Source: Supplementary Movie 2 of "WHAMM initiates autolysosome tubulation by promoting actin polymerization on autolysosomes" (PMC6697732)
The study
The authors study WHAMM, a protein that promotes actin nucleation and also associates with membranes and microtubules, in cultured normal rat kidney (NRK) cells during starvation-induced autophagy. They ask whether it has a role in autolysosome reformation, the late stage in which lysosomal membrane components are recycled from autolysosomes.

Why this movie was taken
It is part of the live imaging of where WHAMM is in starved cells. Wild-type NRK cells stably expressing GFP-WHAMM (shown blue) were transfected with LAMP1-mCherry (shown yellow), which marks lysosomal and autolysosomal membrane. Overlap of the two can look white. Cells were starved for 8 h, about 18 h after transfection, and imaged live by confocal microscopy; the images were deconvolved. One panel, a close-up around a LAMP1-positive compartment that the paper calls an autolysosome; LC3 is not labelled here. The printed clock runs from 3.120 to 4.838 min of the acquisition. The bar's length is not printed; it is 2 µm in the matching figure panel, so probably 2 µm here.

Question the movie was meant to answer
Where is the WHAMM signal relative to the LAMP1-labelled membrane, and how do the two change over time?

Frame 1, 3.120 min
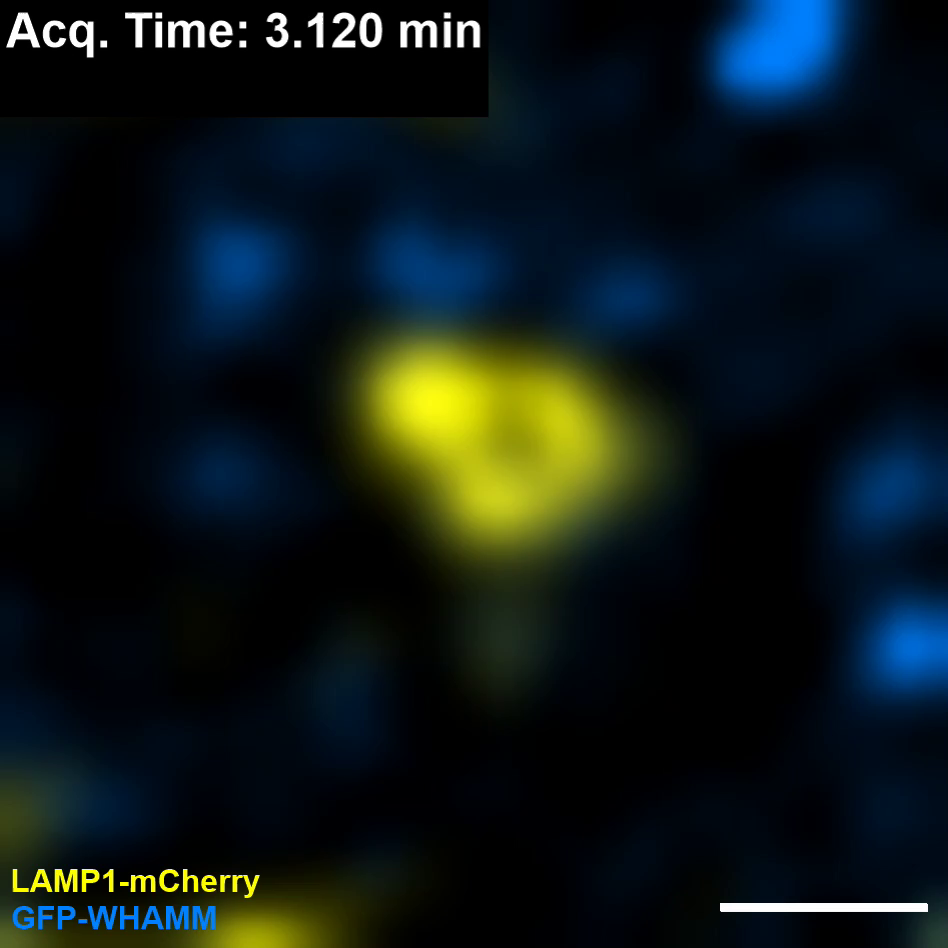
In a starved kidney cell, an autolysosome forms when a lysosome fuses with an autophagosome, digests its contents and is left with surplus lysosomal membrane. In autolysosome reformation, known from other work, phosphoinositides and clathrin help form buds, kinesin pulls them along microtubules into tubules, and scission releases proto-lysosomes that mature into new lysosomes. WHAMM binds membranes and microtubules and activates Arp2/3 to nucleate branched actin, so it could supply force for shaping or extending these tubules. The movie asks whether WHAMM gathers on LAMP1 membrane, and whether the membrane changes shape when it does.

At this moment the autolysosome appears largely free of WHAMM and has no distinct tubule. LAMP1 outlines a body roughly 2–3 µm across (if the bar is 2 µm) around a dimmer lumen, and is strongest in one lobe, which could be a thickened membrane domain or a small lysosome docked or fusing there. WHAMM sits in separate puncta nearby, probably on other membranes; one lies against the margin beside the bright lobe, but at this resolution, closeness does not prove binding. A very faint LAMP1 haze off the narrow end might be a thin extension or out-of-focus membrane.

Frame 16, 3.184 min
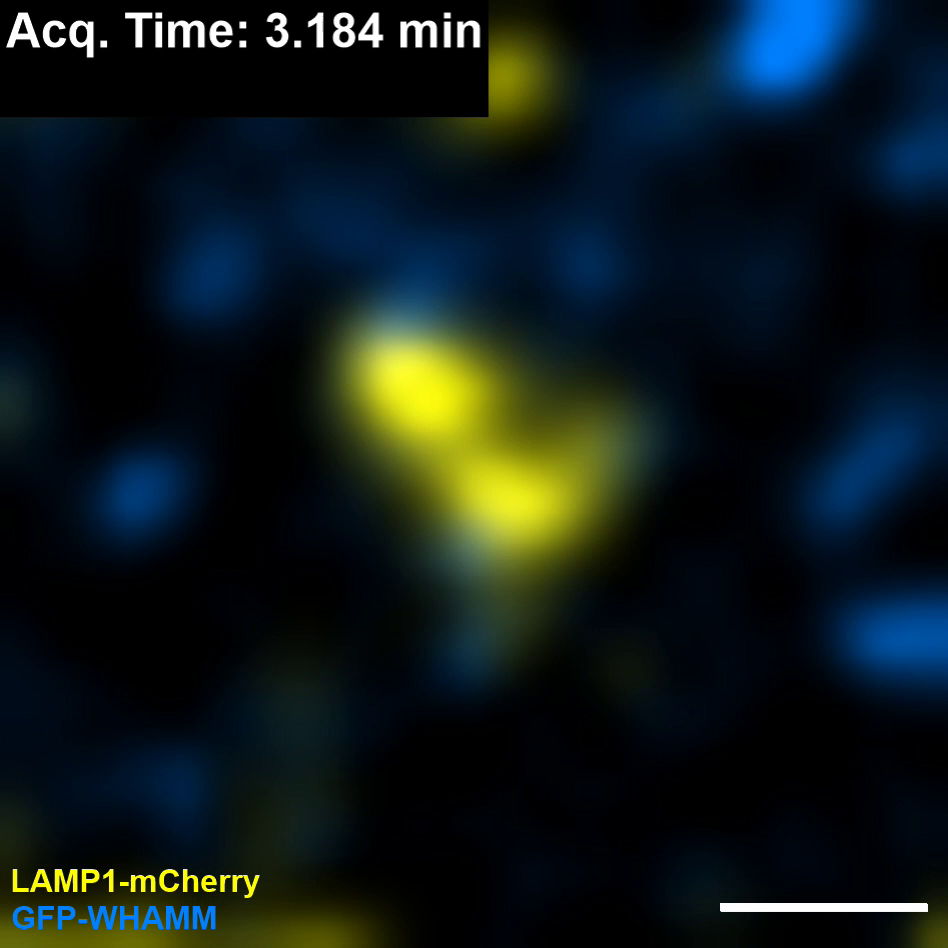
Within about 4 s the autolysosome has changed shape, and WHAMM now touches its membrane at several places. LAMP1 no longer closes around the lumen: it has dimmed on the side between the bright lobe and the far shoulder, leaving two strong domains joined in a bent, V-like body. The membrane may have deformed or redistributed, but a single confocal plane could give the same picture if the organelle rolled or shifted in depth.

WHAMM overlaps weakly with LAMP1 at the outer tip of the bright lobe, the far shoulder and the narrow end, where faint LAMP1 still tapers outward with WHAMM beside it. That persistence makes a short extension somewhat more likely than haze. Patches at the tips and edges would suit local Arp2/3 activation, with branched actin pushing or bracing membrane there, but actin is not labelled, and mobile WHAMM puncta passing close by could also produce the overlap.

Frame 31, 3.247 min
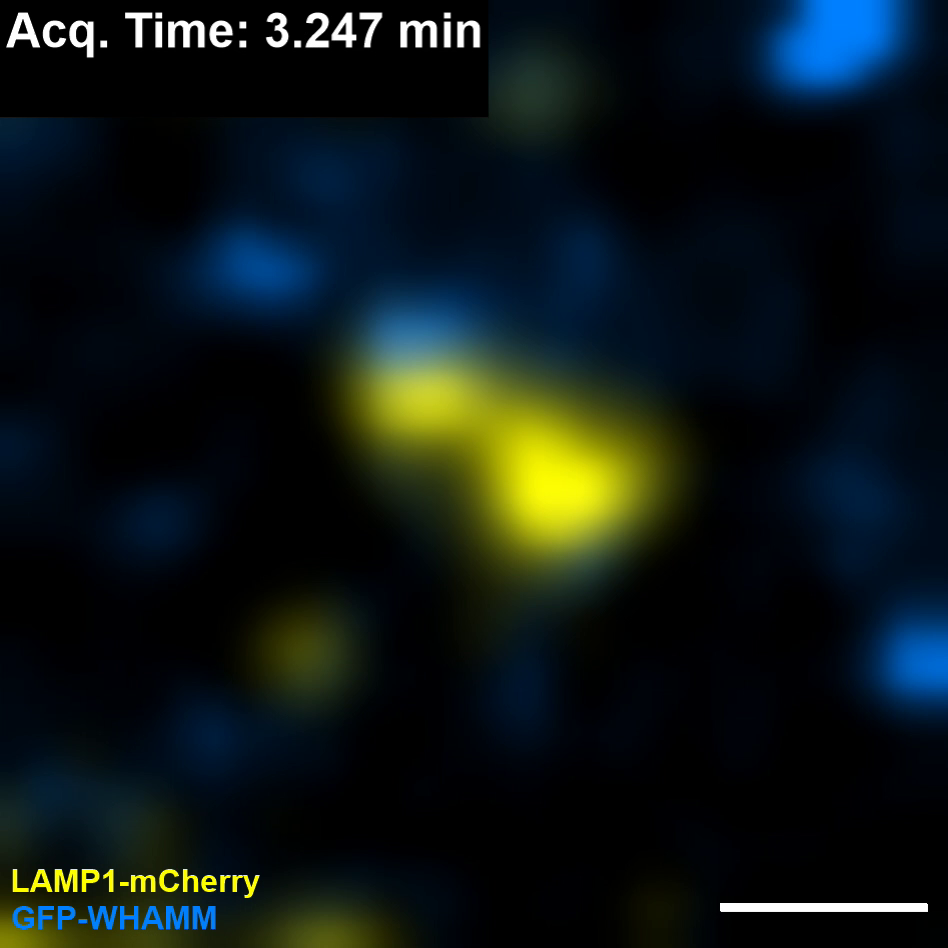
WHAMM is now concentrated on one end of the autolysosome, forming a brighter cap on the outer tip of the first lobe where its signal partly overlaps LAMP1. It was weakly present at this tip about 4 s ago, while neighbouring puncta have shifted or faded, so chance passage is a less likely explanation and recruitment or capture on the membrane a better one. A WHAMM-bearing vesicle docked there would look similar.

LAMP1 has shifted in balance: the capped lobe is smaller and dimmer, and the other lobe is now the brighter one, joined to it by a narrower bridge. Membrane may be flowing between them, or the organelle may have rolled in the focal plane. Arp2/3-driven actin under the cap could be starting to deform the tip, but no tubule emerges yet.

WHAMM has left the far shoulder, and the taper at the narrow end has nearly faded, which weakens my earlier reading of it as a short extension. A separate LAMP1 spot has appeared nearby, with no visible link to the autolysosome, probably a lysosome entering focus.

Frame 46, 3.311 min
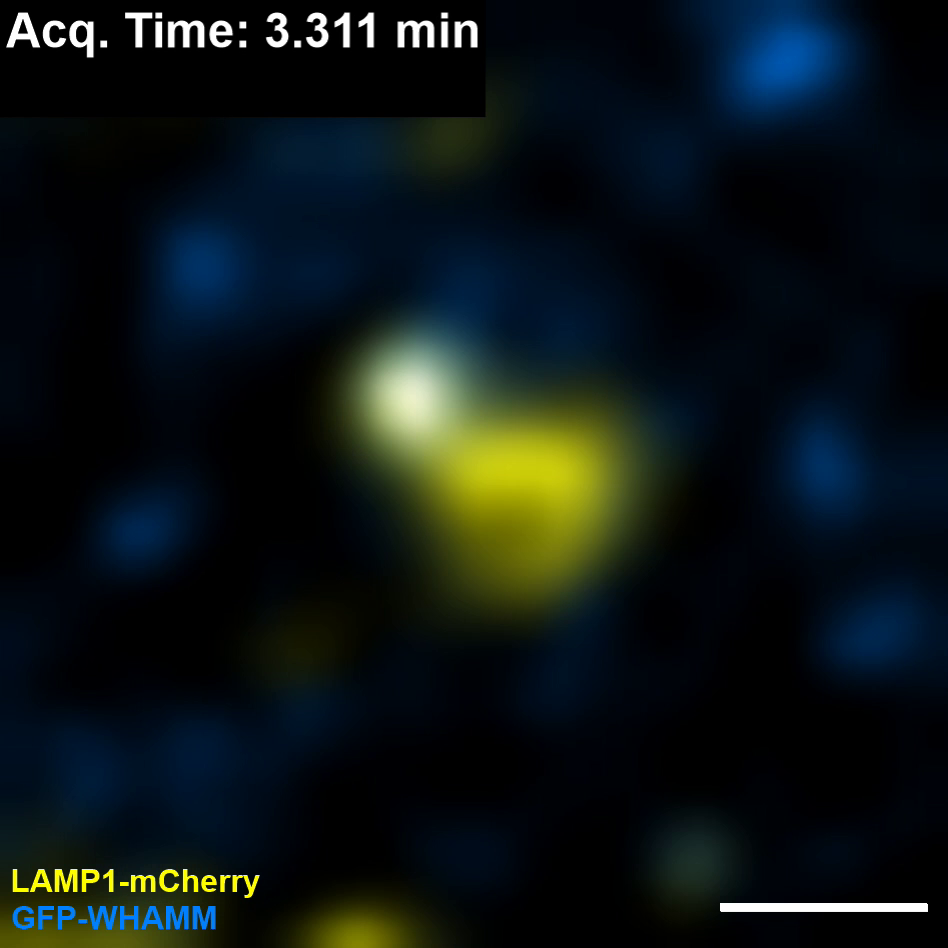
WHAMM is now concentrated in a single LAMP1-positive bud on the autolysosome. The cap seen about 4 s ago sat partly outside the lobe, but WHAMM and LAMP1 now coincide in a compact, rounded knob roughly 1 µm across (if the bar is 2 µm), still joined to the larger body. The rest of the autolysosome's membrane carries little WHAMM, which suggests a local recruitment site. Arp2/3 activated there could push the membrane outward or brace it into a bud before a tubule extends, though no tubule is visible. A small WHAMM-bearing lysosome docked here would look the same, and movement between exposures of the two channels could have produced part of the earlier offset.

The larger body again shows a dimmer lumen inside a LAMP1 rim, brightest on the side facing the bud. This makes the V shape and solid lobe of my earlier notes more likely a tilted or shifted view of a vesicle than lasting membrane flow between domains.

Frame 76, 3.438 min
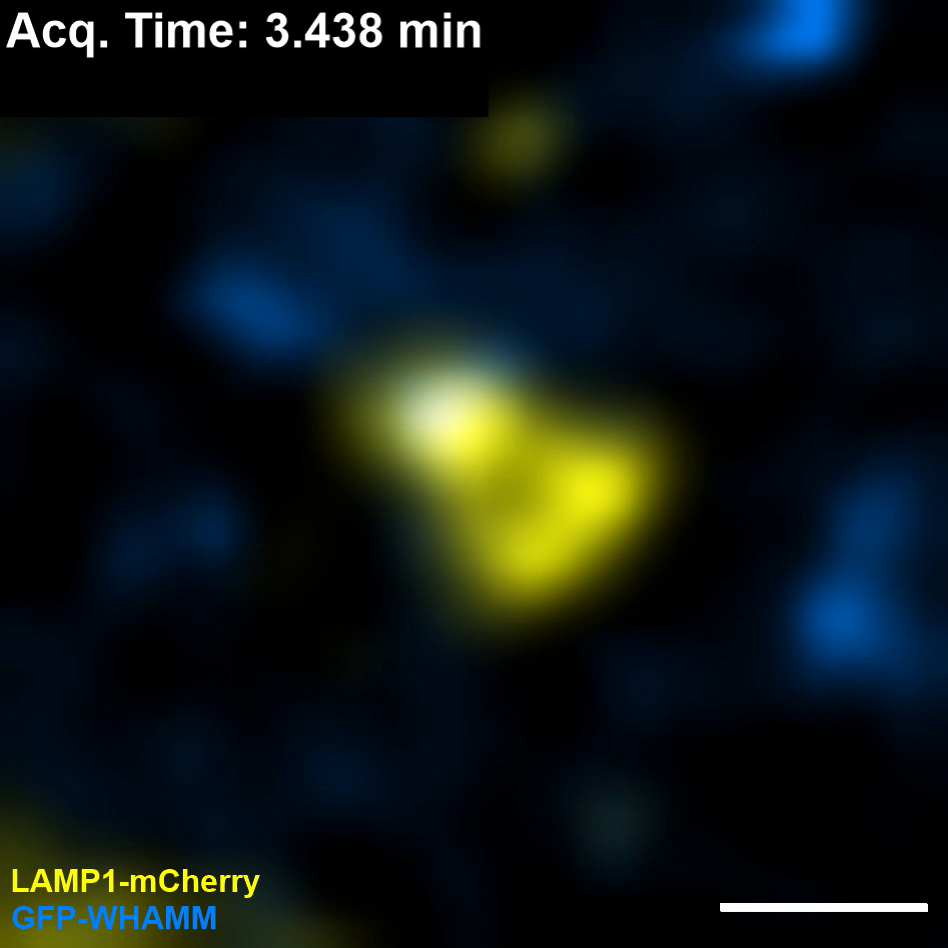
WHAMM stays with the same pole of the autolysosome, now for about 11 s, while the membrane beneath it changes. About 4 s into the interval the bud's LAMP1 fell to roughly half and the body swung about 0.35 µm away (if the bar is 2 µm), yet the patch kept its brightness and moved only about half as far. LAMP1 then returned under the patch, where it is now brightest and merges broadly with the body. A patch that holds while LAMP1 comes and goes was more likely captured here than passing, though it may be anchored partly to microtubules or another membrane, and rolling could give the same sequence. The merging weakens the idea of a separate lysosome merely docked there, although a docked one could also have fused or moved closer.

WHAMM now lies about 0.3 µm closer to the body, and a faint LAMP1 shoulder reaches outward past it. If this is the start of a tubule, WHAMM marks its base rather than its tip, where branched actin might brace or squeeze the neck. It is still too short and blurred to call a tubule.

The body keeps its dim lumen, with a second bright LAMP1 domain now on its far side, more likely through rolling or a focus shift than membrane flow.

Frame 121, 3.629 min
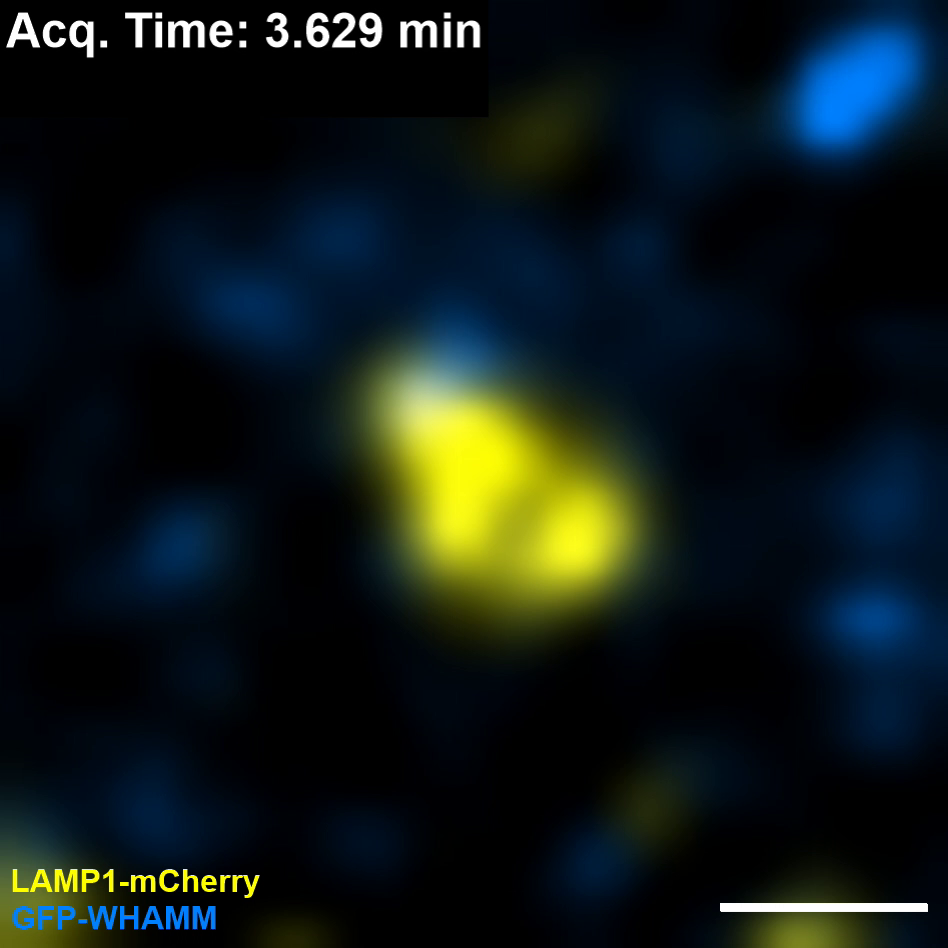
The autolysosome shows a short LAMP1 bud at its WHAMM-bearing pole but does not extend it into a tubule. Around 3.50 min a rounded knob, somewhat under 1 µm across (if the bar is 2 µm), stood out from the body with weak WHAMM signal at the neck behind it. The knob lay within about 0.1 µm of where the first bud stood some 11 s earlier, so it was more likely the same bud filling with membrane or returning to focus than a new one pushed out. The faint shoulder in my last note was probably this bud, not a growing tubule. About 4 s later the knob had merged into a broad lobe overlapping WHAMM. Now WHAMM is back at the outer tip, partly beyond the LAMP1 signal.

WHAMM has kept to this pole for about 23 s, strengthening the case for a stable membrane domain. Its shift between neck and tip suggests no fixed position on the bud. Arp2/3 actin may support the bud here, with membrane tension limiting it unless a motor captures it, though a rolling organelle could also hide it. The brighter LAMP1 and narrower lumen probably reflect focus or tilt.

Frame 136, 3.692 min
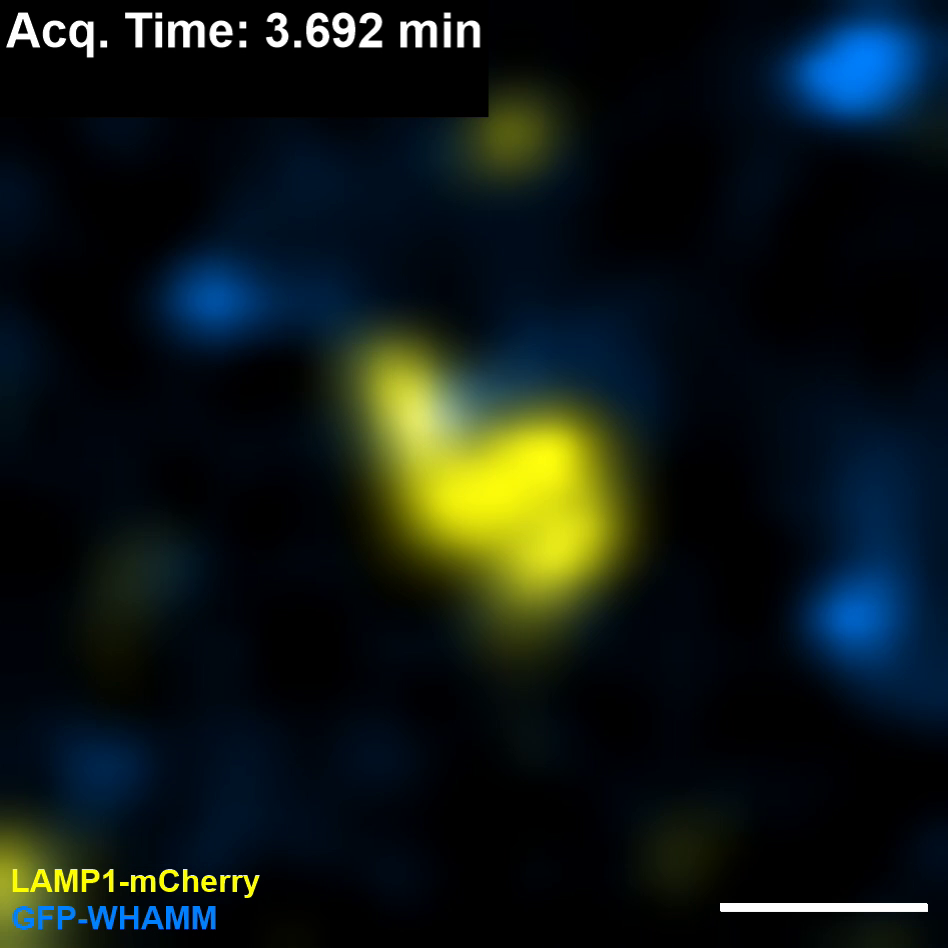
The autolysosome now carries its clearest extension yet: the WHAMM-bearing pole has become a finger of LAMP1 membrane, roughly 1 µm long (if the bar is 2 µm). Its end advanced only a few tenths of a micrometre in about 4 s. Much of the new shape comes from a notch opening between the finger and the body, so narrowing at the side contributed as well as outward growth. This could be an early reformation tubule, though a rolling organelle could bring an existing arm into view.

WHAMM no longer caps the tip. It overlaps LAMP1 along the notch side of the finger, near its base, and fades into a weak haze over the notch, leaving the end nearly WHAMM-free. Arp2/3-driven actin there might squeeze or brace the neck, while a microtubule motor could pull the tip; neither is labelled. The failed extension in my last note now looks more like a pause at a pole where WHAMM has persisted for about 27 s.

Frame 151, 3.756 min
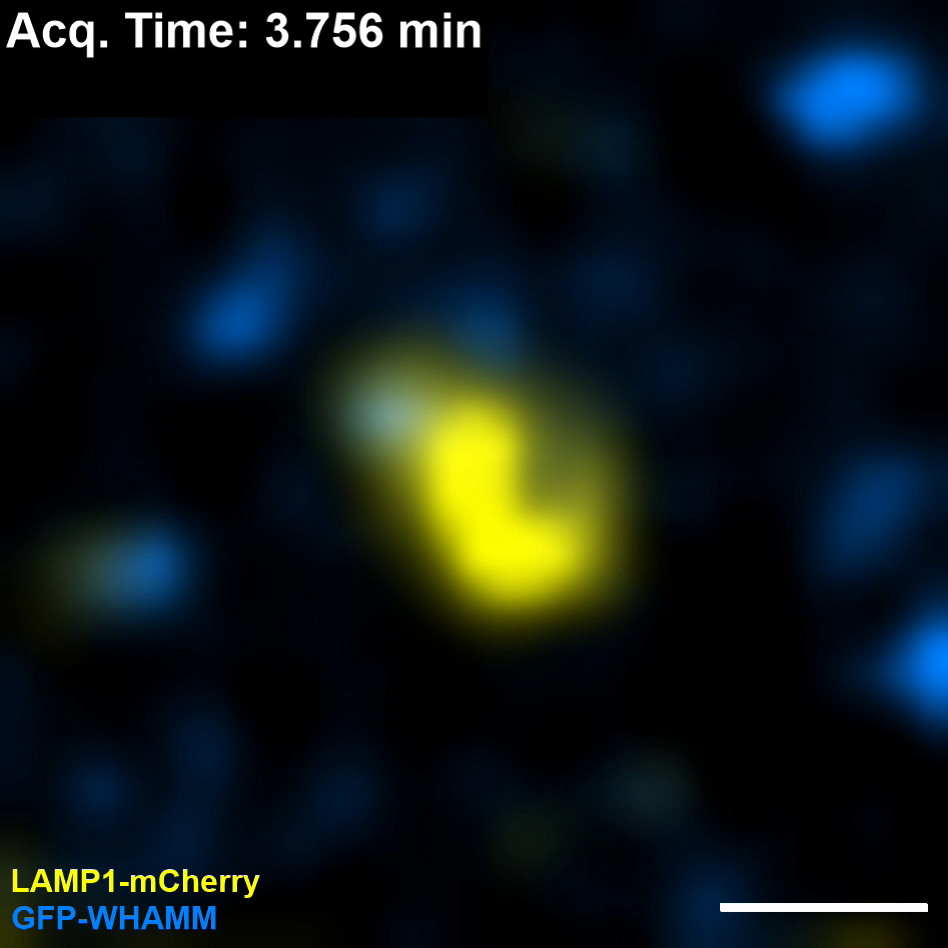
The autolysosome has lost its finger within about 4 s without visibly releasing a vesicle. The WHAMM-bearing pole is now a broad, dim LAMP1 lobe still joined to the body, and the notch beside it has filled with faint LAMP1. Membrane tension may have pulled the extension back before a motor or scission machinery could stabilise it. However, the body changed at the same moment, with a dim lumen reopening inside a thick LAMP1 rim, so rolling or a focus shift could also have hidden the finger. My reading of it as an early reformation tubule is therefore weaker.

WHAMM remains at this pole after about 31 s, but its patch has moved roughly half a micrometre, from the notch side to the lobe's outer part. This suggests a mobile patch, or one carried by the turning membrane, rather than a fixed neck collar. A second, weaker WHAMM punctum touches the rim near the former notch, possibly bound there or merely passing.

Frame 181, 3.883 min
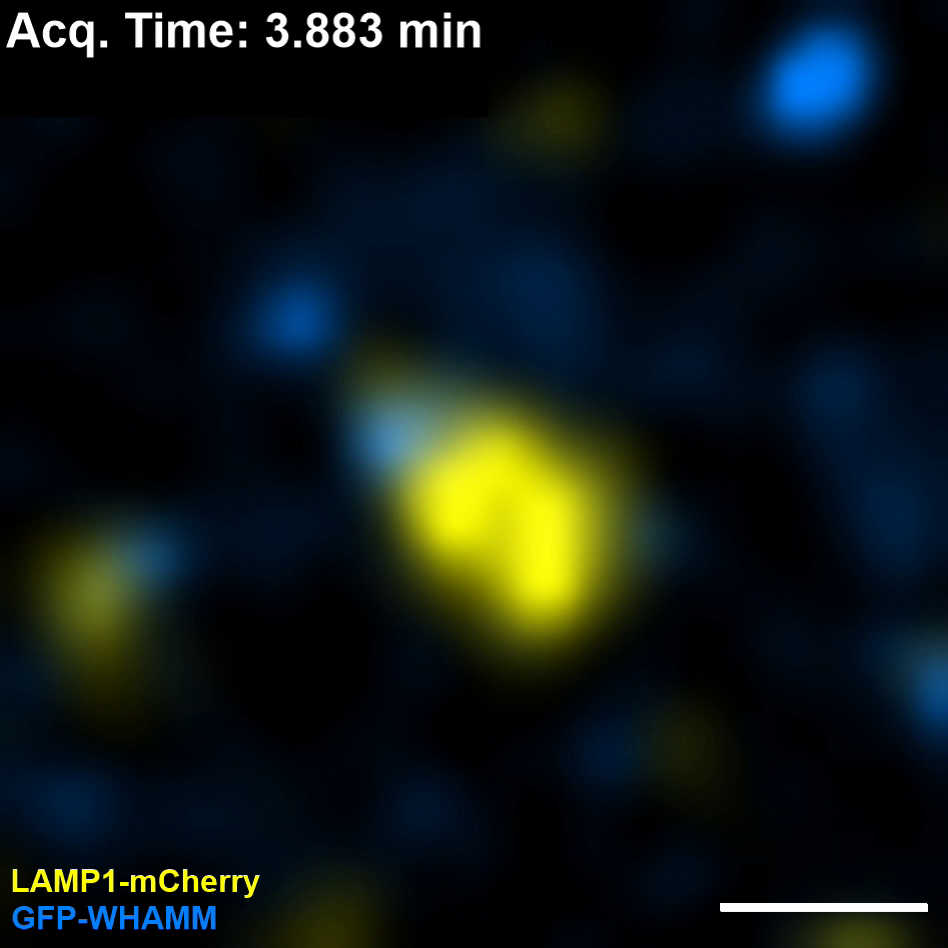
The autolysosome drew out its WHAMM-bearing pole again, then its bright membrane pulled back into a compact body, leaving WHAMM on the narrow part. About 4 s into the interval, LAMP1 tapered past WHAMM to a faint point. Now WHAMM is brighter and lies just outside the strong LAMP1 signal, with a dim LAMP1 tip roughly 0.7 µm beyond it (if the bar is 2 µm). That could be a thin neck with WHAMM beside it, where Arp2/3-driven actin might brace or squeeze the membrane. Scission is not shown: faint signal may still link tip and body, and rolling or focus could produce the same taper.

WHAMM has stayed at this pole for about 38 s, through repeated changes in membrane shape. The second punctum near the former notch has moved off and faded, so it was probably passing. A smaller LAMP1 compartment nearby also keeps WHAMM at one end, hinting that polarised association is not unique to this autolysosome.

